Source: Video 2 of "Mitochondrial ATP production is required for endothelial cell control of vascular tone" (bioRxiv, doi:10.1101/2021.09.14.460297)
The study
The authors open small arteries from rats and mice, pin them flat with the endothelium exposed, and use drugs against mitochondria to test what mitochondrial ATP production does in endothelial calcium signalling and control of artery diameter.

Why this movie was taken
It is the unstimulated (basal) condition, with no flow and no agonist. One field of endothelium in an intact artery (mesenteric, rat as far as the text indicates) is shown before (left) and after (right) oligomycin (2.4 µM, 40 min incubation), a blocker of the mitochondrial ATP synthase. Cells are loaded with the calcium dye Cal-520/AM, brighter when calcium rises. On each side: a pseudocoloured F/F0 movie (blue 1.0 to red 1.5); a map of 196 cell locations (magenta) with five randomly chosen cells in other colours; calcium traces of those five cells, in matching colours; and a heatmap of all cells (rows) against time. Widefield, 40x, 10 frames per second, 2 min each. Scale bar 50 µm.

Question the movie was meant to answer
What calcium activity do unstimulated endothelial cells show, and does it differ before and after oligomycin?

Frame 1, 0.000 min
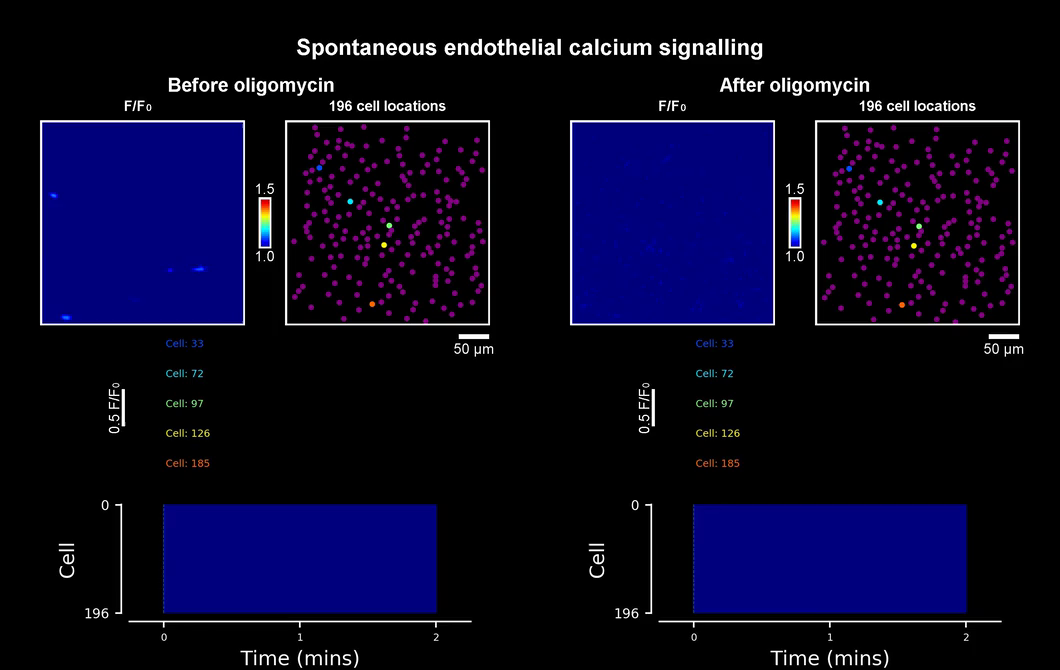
The endothelium is the single layer of cells lining the artery, here held at rest in an intact vessel opened flat, without flow or agonist. In rat mesenteric endothelium, spontaneous calcium signals persist without external calcium but disappear when SERCA or IP3 receptors are blocked, so they come mainly from IP3 receptors on the endoplasmic reticulum (PMC6341391). The release can stay local or spread through a cell as a wave, then pumps such as SERCA clear the calcium using ATP. In endothelium generally, such signals drive nitric oxide production and hyperpolarisation, which relax the underlying muscle. Mitochondria could support signalling by supplying ATP or by buffering calcium, although in these cells they lie on average about 0.9 µm from release sites and are mobile, which fits a diffusible supply better than tight local buffering (PMC6341391). Oligomycin blocks ATP synthase, so comparing the same 196 cells before and after tests whether resting activity needs mitochondrial ATP, although glycolysis may compensate.

At this instant nearly all cells are at baseline Cal-520 signal. Before oligomycin, a few scattered sites show small calcium rises, each about 15 µm or less across, probably parts of single cells, while their neighbours stay quiet; this suggests independent local release rather than a tissue-wide wave. After oligomycin, only faint mottling near baseline is visible. One instant cannot establish a difference, because events are brief and sparse, and the traces and heatmaps have not yet accumulated data.

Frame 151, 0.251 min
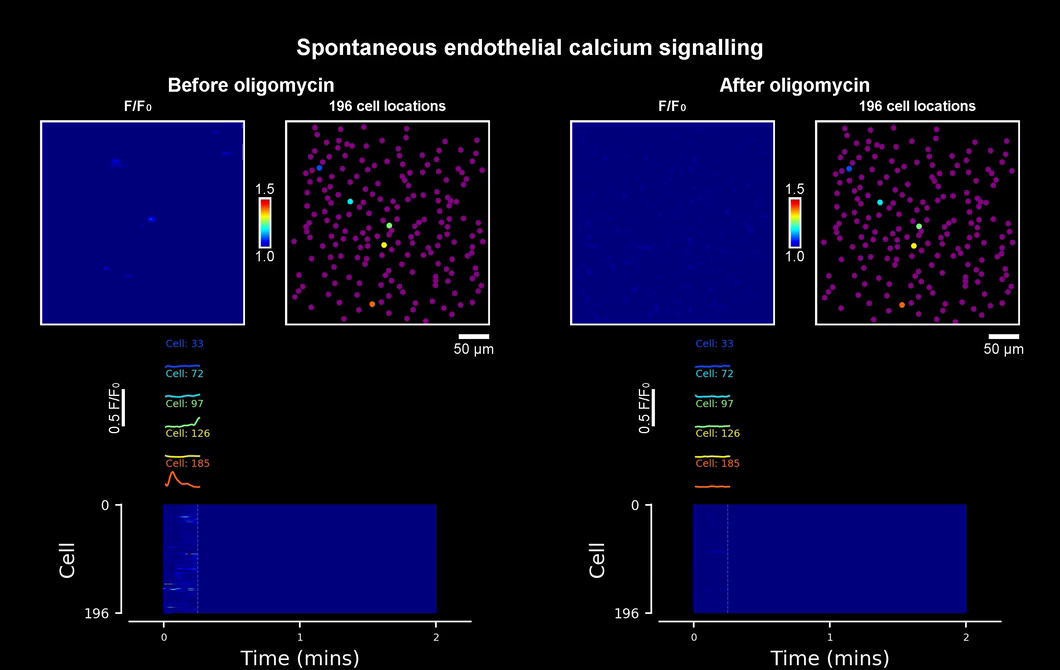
Before oligomycin, individual endothelial cells fire brief, asynchronous calcium transients while most of the sheet stays at rest. Cell 185 rises by about 0.2 F/F0 in roughly 3 s, then falls more slowly, nearing baseline by about 8 s. The strongest flashes come from sites next to sampled cells: one beside cell 185 reaches about 1.36 F/F0 at 3 s, and one beside cell 97 about 1.38 at 11 s. Cell 97 barely responds to that neighbour and begins its own clear rise only at the end of the interval, while cells 33, 72 and 126 stay nearly flat. So even a strong transient need not recruit the adjoining cell, and the heatmap gains short streaks in separate rows rather than a shared band, which supports independent triggering. The fast rise and slower fall fit a burst of store release through IP3 receptors, followed by pumping and buffering.

After oligomycin, all five cells stay flat and the heatmap shows only faint traces, so the difference now holds over 15 s. Loss of mitochondrial ATP could limit the release step itself. Emptied stores or depolarised mitochondria are less likely, because in these arteries oligomycin alone left releasable store content unchanged and had no detectable effect on mitochondrial potential over 5 min (PMC6341391). Dye loss during the 40 min incubation could also contribute. F/F0 would hide a shift in resting calcium.

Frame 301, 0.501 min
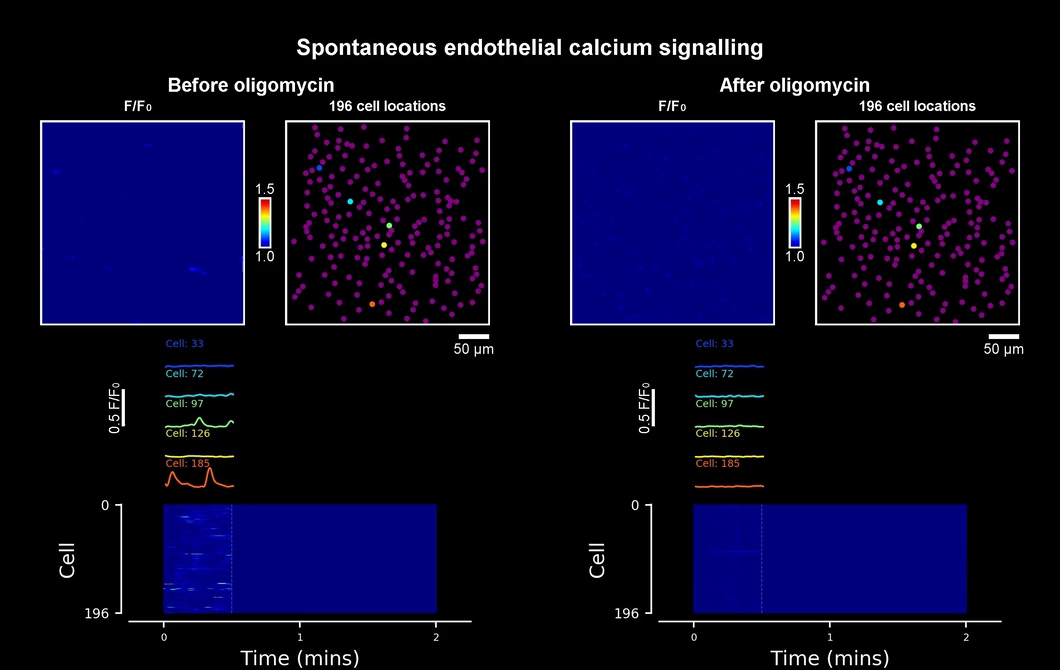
Before oligomycin, some endothelial cells fire repeatedly, so their stores probably recover enough between events to release again. Cell 185 peaks a second time, about 17 s after the first, at about 0.25 F/F0, at least as large as before, and again falls more slowly than it rose (about 2 s up, 4 s to fall most of the way), as expected when release is quick and clearance gradual. Cell 97 completes a transient of about 0.1 and begins a smaller rise some 14 s later, while cells 33 and 126 stay quiet. Such cell-to-cell differences could reflect IP3 level, receptor sensitivity or store filling.

As cell 185 declines, three cells start in turn at about 21.6, 22.4 and 23.8 s, each some 50 to 60 µm from the last. The middle one is the strongest event so far, nearly 1.5 F/F0 over almost 25 µm, so release has spread through much of that cell. No front crosses the gaps and cells between stay dark; weak coupling remains possible, but chance would also explain the sequence.

After oligomycin, the five cells remain flat through 30 s. A few faint heatmap streaks show weak residual fluctuations, so signalling looks strongly suppressed, though the mechanism is still unresolved.

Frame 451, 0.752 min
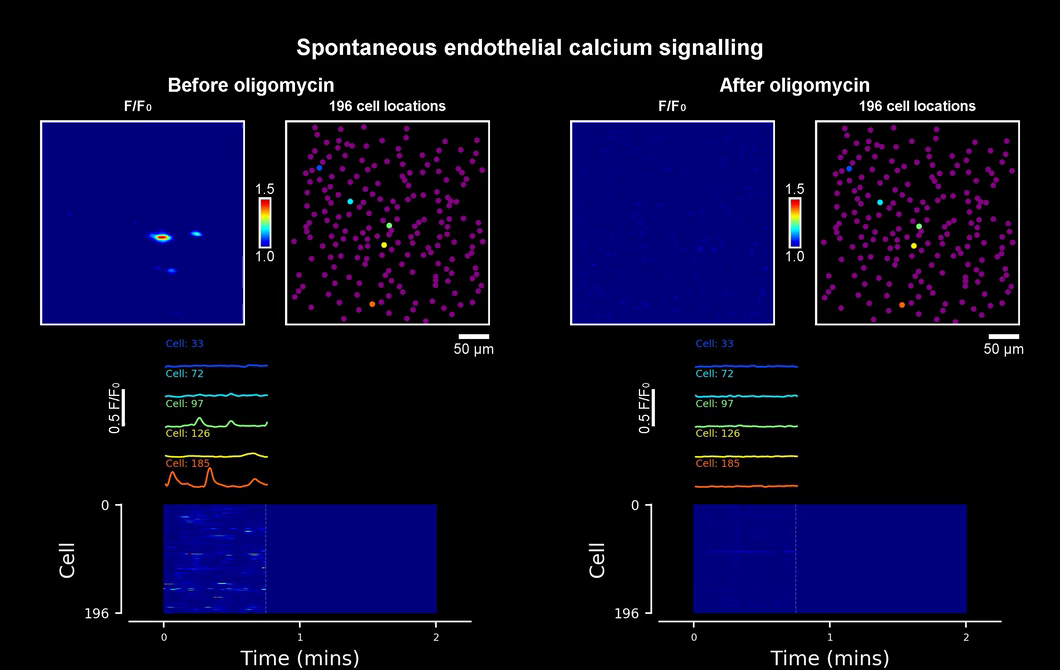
Before oligomycin, resting cells keep firing, but the size of release varies from event to event. Cell 185 fires a third time about 20 s after its second transient, reaching only about 0.1 F/F0, less than half the previous peak. Incomplete store refilling or recruitment of fewer IP3 receptors could explain this. Cell 126, silent until now, makes a slow, shallow rise of about 0.05 and recovers, so a quiet cell can still be capable of signalling.

Elsewhere, single cells release strongly. An unsampled cell about 55 µm from cell 185, which gave only about 1.2 F/F0 at 23 s, reaches nearly 1.5 at 37 s over about 25 µm, so one cell can produce both partial and near-complete release. The interval ends with another cell near 1.5 F/F0, its signal drawn out over roughly 30 µm; release has probably spread along much of it. Two weaker sites about 55 µm away are active too: one starts with it, the other about 1.5 s later, with no visible wave linking them. Cell 97, about 35 µm away, just begins to rise, through weak coupling, widefield spill or coincidence.

After oligomycin, all five traces stay flat through 45 s, with no comparable transient elsewhere, extending the apparent suppression.

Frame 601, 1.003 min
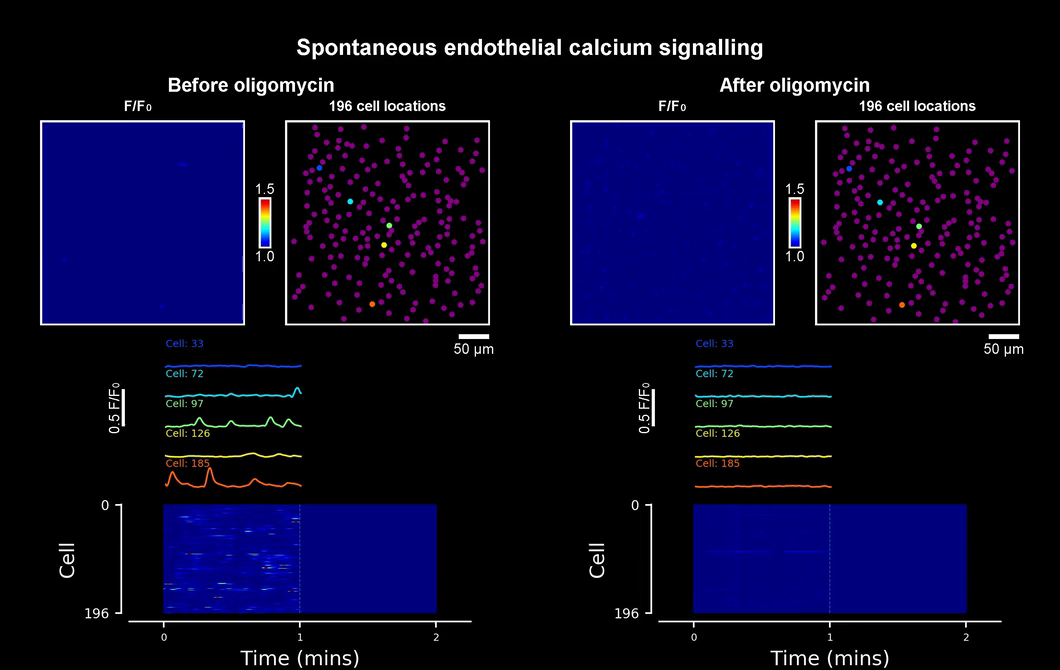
Before oligomycin, the sheet reaches its busiest moment so far, yet still as separate single-cell events. Between about 56 and 58 s three widely spaced cells release strongly in turn, to at least 1.5, about 1.4 and about 1.35 F/F0. The first begins as a small spot and within about half a second fills some 25 µm, as expected if release from one site recruits IP3 receptors along the cell. The others lie roughly 140 to 250 µm from it, with quiet cells between and no front, so coincidence is likely. One is the cell that fired at 37 s.

Some cells release again within about 8 s, so their stores and IP3 receptors must recover at least partly in that time. Cell 97 peaks at about 0.13 and 0.1 F/F0, about 8 s apart, after earlier gaps of 14 to 18 s; such uneven intervals fit chance triggering near threshold better than a fixed pacemaker. The bright cell seen at 45 s falls almost to baseline within about 2.5 s, showing fast clearance. One of its weaker distant neighbours flares about 7 s after its first event to roughly 1.3, over a wider area; presumably release recruits more of that cell the second time. Cell 72, nearly flat until now, rises by about 0.1.

After oligomycin, the five cells stay flat for the full first minute, with only a faint line in one heatmap row. Chance silence in a few sampled cells is therefore an unlikely explanation, although reduced dye responsiveness is not excluded.

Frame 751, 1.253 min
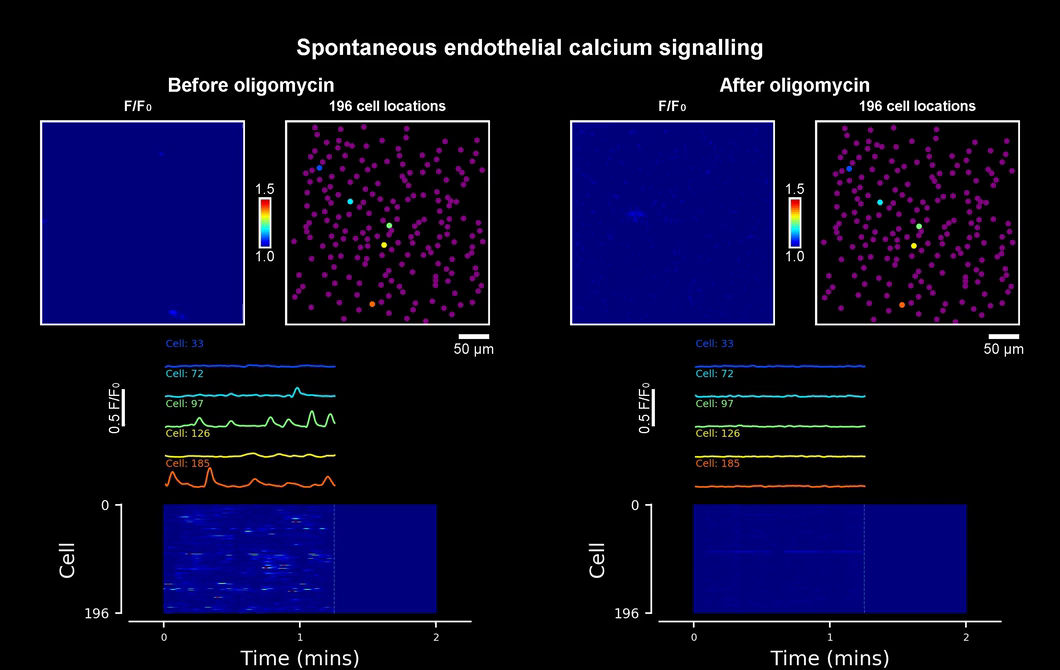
Before oligomycin, cell 97 moves from occasional release to near-regular repetition. It peaks near 0.2 F/F0, then about 0.17 some 8 s later, both larger than its earlier events, so its calcium stores refill well enough not to run down. Its last four peaks lie about 8 to 10 s apart, which weakens my earlier argument against a pacemaker: recovery of IP3 receptors or stores may now set the pace. During the first of these transients an adjacent, separately mapped cell about 15 µm away fires within roughly half a second; during the second it stays quiet. That neighbour also flashed strongly at 11 s without clearly recruiting cell 97, so the two can fire alone, and the near-coincidence could be weak coupling, chance or widefield spill into cell 97's trace. Cell 185 rises by about 0.13 near the second transient but lies about 130 µm away with no front between, so coincidence is likely.

After oligomycin, the five cells stay flat, but one unsampled cell holds a weak, elongated elevation of a few per cent that waxes and wanes, probably the faint persistent heatmap row. Suppression is therefore not absolute, and Cal-520 can still report at least small changes there.

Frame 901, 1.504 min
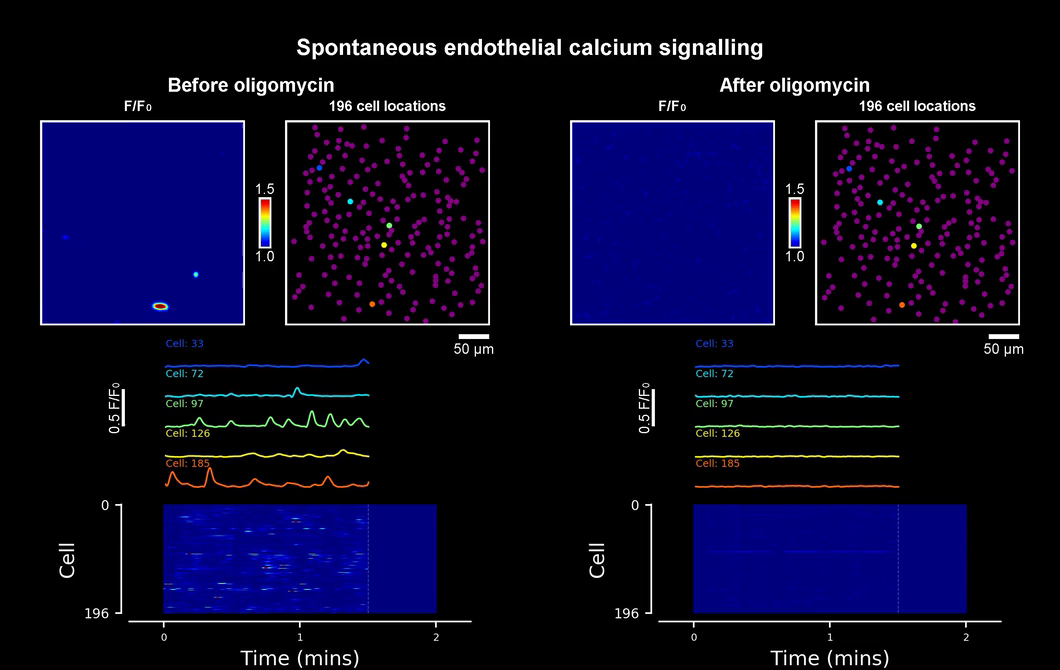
Before oligomycin, the quietest sampled endothelial cells can also signal. Cell 126 makes its largest rise, about 0.1 F/F0 at 79 s, and cell 33, flat for over 80 s, rises by roughly 0.1 and is already falling. All five sampled cells have now been active, so silence probably reflects low release probability rather than inability. Cell 97 fires twice more, at intervals shortened to about 6 to 7 s, but peaks drop to about 0.1 with incomplete recovery between them. This qualifies my claim that its stores do not run down: refilling or IP3 receptor recovery may now lag behind firing.

Event kinetics also differ. The cell that fired strongly at 37 and 58 s goes from baseline to at least 1.5 F/F0 within about 0.5 s, over roughly 25 µm, a regenerative burst that shows its stores had recovered. A compact site about 10 µm across and 75 µm away instead climbs over about 1 s to nearly 1.4, then declines smoothly for more than 4 s without spreading. One smooth decline suggests prolonged local release or slow clearance more than a string of separate releases.

After oligomycin, the weak elevation in the unsampled cell fades to baseline by about 88 s without becoming a sharp transient, an even fainter one appears briefly in another cell, and the five sampled cells remain flat.

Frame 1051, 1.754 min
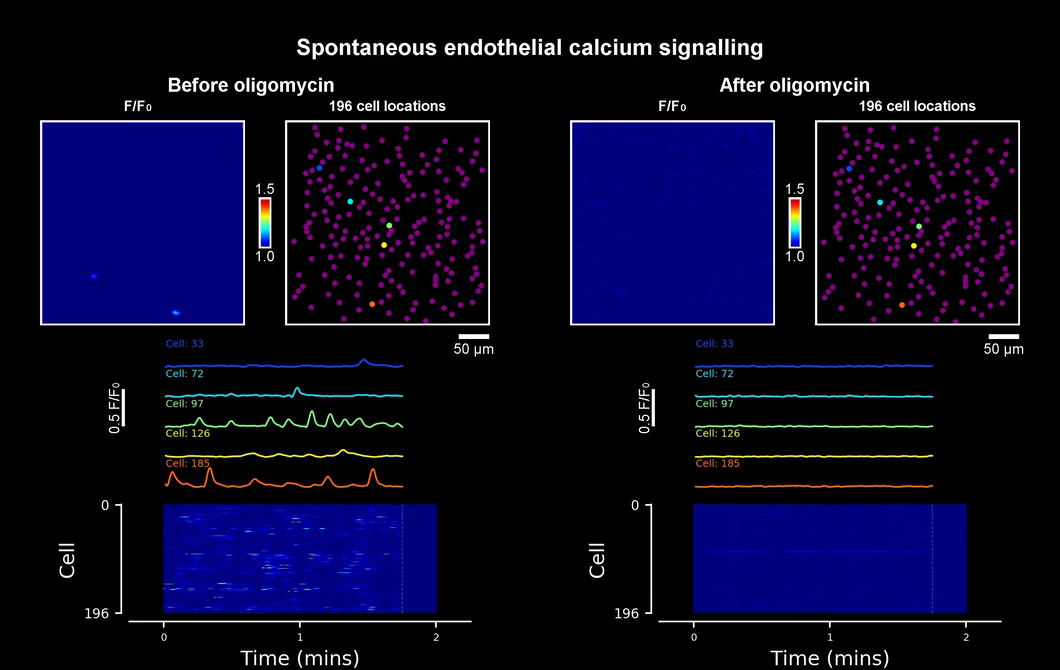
Before oligomycin, resting cells remain able to mount strong release nearly two minutes in. Cell 185 fires again about 20 s after its last peak, reaching about 0.22 F/F0, close to its largest earlier event, so its smaller transients reflected no progressive store depletion. It peaks as the bright cell about 55 µm away clears nearly to baseline; no front connects them, leaving weak coupling or coincidence. Cell 97 instead dwindles to bumps of about 0.05, consistent with receptor or store recovery lagging behind its rapid firing, or with a falling IP3 drive.

The small confined site fades, rebrightens and fades again over about 12 s, supporting repeated local release. The bright cell's site fires again, more weakly, about 12 s after its large event, while a site roughly 25 µm away is active just before and just after, which argues against a simple one-way wave.

After oligomycin, the five cells stay flat and no clear transient appears, so suppression persists.

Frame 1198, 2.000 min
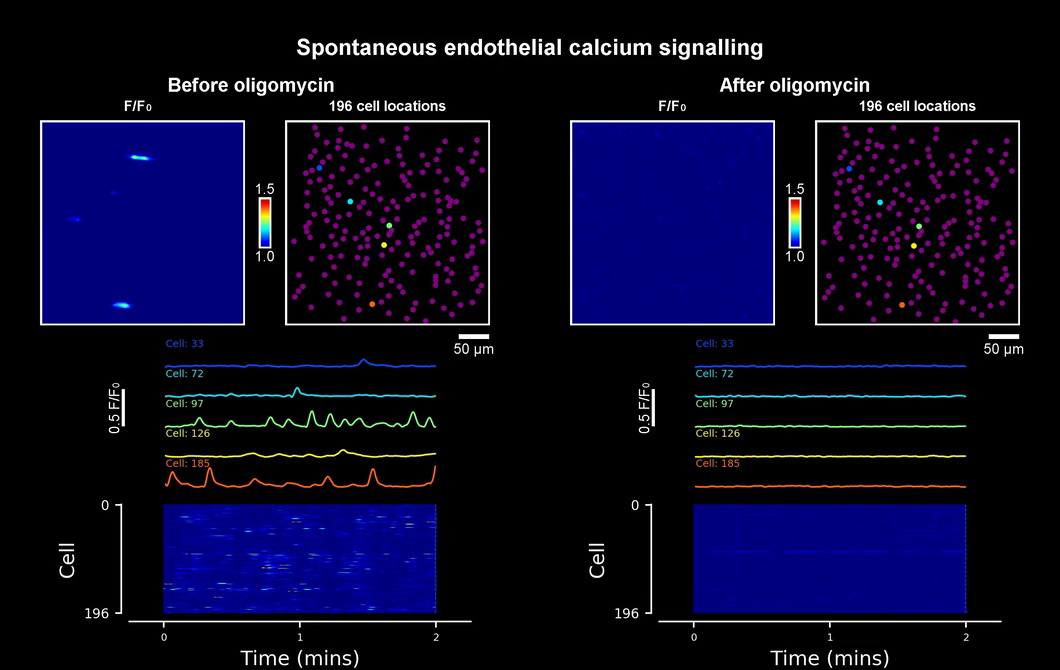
Before oligomycin, resting endothelial cells are still firing strongly at two minutes, each on its own schedule. Cell 97, which had dwindled, recovers to about 0.19 F/F0 and fires again at about 0.12 some 7 s later, so its decline was a reversible lag in store or IP3 receptor recovery, or a dip in IP3, rather than exhaustion. Cell 185 rises steeply to about 0.26, roughly 28 s after its last peak and still climbing, with signal along nearly 30 µm of the cell. Another cell about 240 µm away is bright simultaneously, with no front between them, so coincidence is likely. The field had been almost quiet about 7 s earlier, as expected of sparse, independent triggering.

After oligomycin, the five cells stay flat to the end, and the heatmap retains only one faint persistent row. Resting signalling is therefore strongly reduced, consistent with a need for mitochondrial ATP production. The movie alone cannot separate ATP loss from altered mitochondrial potential, dye loss or rundown with time.

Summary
The resting endothelium signals through brief, asynchronous calcium rises in individual cells. In rat mesenteric endothelium these arise from IP3 receptor release from the endoplasmic reticulum (PMC6341391), with ATP-dependent clearance following. Before oligomycin, small sites are active from the start and cells fire throughout the two minutes. Cell 185 peaks near 0.06, 0.33, 0.66, 1.2 and 1.53 min and is rising again at 2.0 min. Cell 97 fires about ten times, while cells 33, 72 and 126 are mostly quiet but each rises at least once. Some events stay local. Others fill much of a cell, reaching about 1.5 F/F0 over roughly 25 to 30 µm near 0.39, 0.62, 0.75, 0.93 and 1.50 min; the fastest climbs within about half a second. No front crosses the sheet, and neighbouring sites fire together no more often than chance predicts, so triggering looks largely independent. After oligomycin, the five sampled cells stay flat throughout and only faint, slow elevations remain. Continued release probably depends on mitochondrial ATP at the release step: in these arteries oligomycin left store content and mitochondrial potential unchanged, and removing glucose did not reduce resting activity (PMC6341391).

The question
Unstimulated cells show sparse, repeated, unsynchronised calcium transients, mostly about 0.05 to 0.25 F/F0 in the sampled cells and larger in a few others. After oligomycin this activity is almost abolished: nearly 90 distinct flashes before, against no cell-sized flash of that strength after. The movie answers the descriptive question clearly for this field: the traces and heatmaps already differ at 0.50 min, the 1.50 min frame contrasts strong release with near silence, and the completed 2.00 min records show the difference lasting. It answers the cause only partly. There is one field, with no time-matched vehicle visible, so rundown is not excluded. Complete dye loss is unlikely, because in the companion acetylcholine recording of the same cell map after oligomycin many cells still give small, slow rises. F/F0 also cannot show whether resting calcium shifted.

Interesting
1. Activity is concentrated: about a tenth of the heatmap rows hold nearly half of the active time, although roughly half show some event. The busy cells may have higher IP3 production or more sensitive receptors. Cell 97 also fires repeatedly before flow in the companion flow recording, while cells 72 and 126 are quiet there, so the pattern may be partly stable. I am fairly confident of the unevenness, less of its stability. IP3 uncaging in the same cells would test whether the difference lies in IP3 supply or in receptor sensitivity.

2. Cell 97 fires faster between about 1.1 and 1.45 min while its peaks shrink, dwindles near 1.7 min, then recovers. Recovery of stores or IP3 receptors may limit output. Confidence is low, from one cell, and an adjacent cell fires within about a second of it several times, so coupling or spill may contribute. Store-calcium imaging, partial SERCA inhibition and gap-junction block could test it.

3. After oligomycin, one unsampled cell holds a weak elevation of a few per cent, clearest between about 1.0 and 1.4 min, probably the persistent heatmap row. It may have slow calcium entry or poor clearance, though motion or uneven dye could mimic it. Confidence is low to moderate. Ratiometric imaging, calcium-free solution and glycolysis inhibition would help distinguish these.

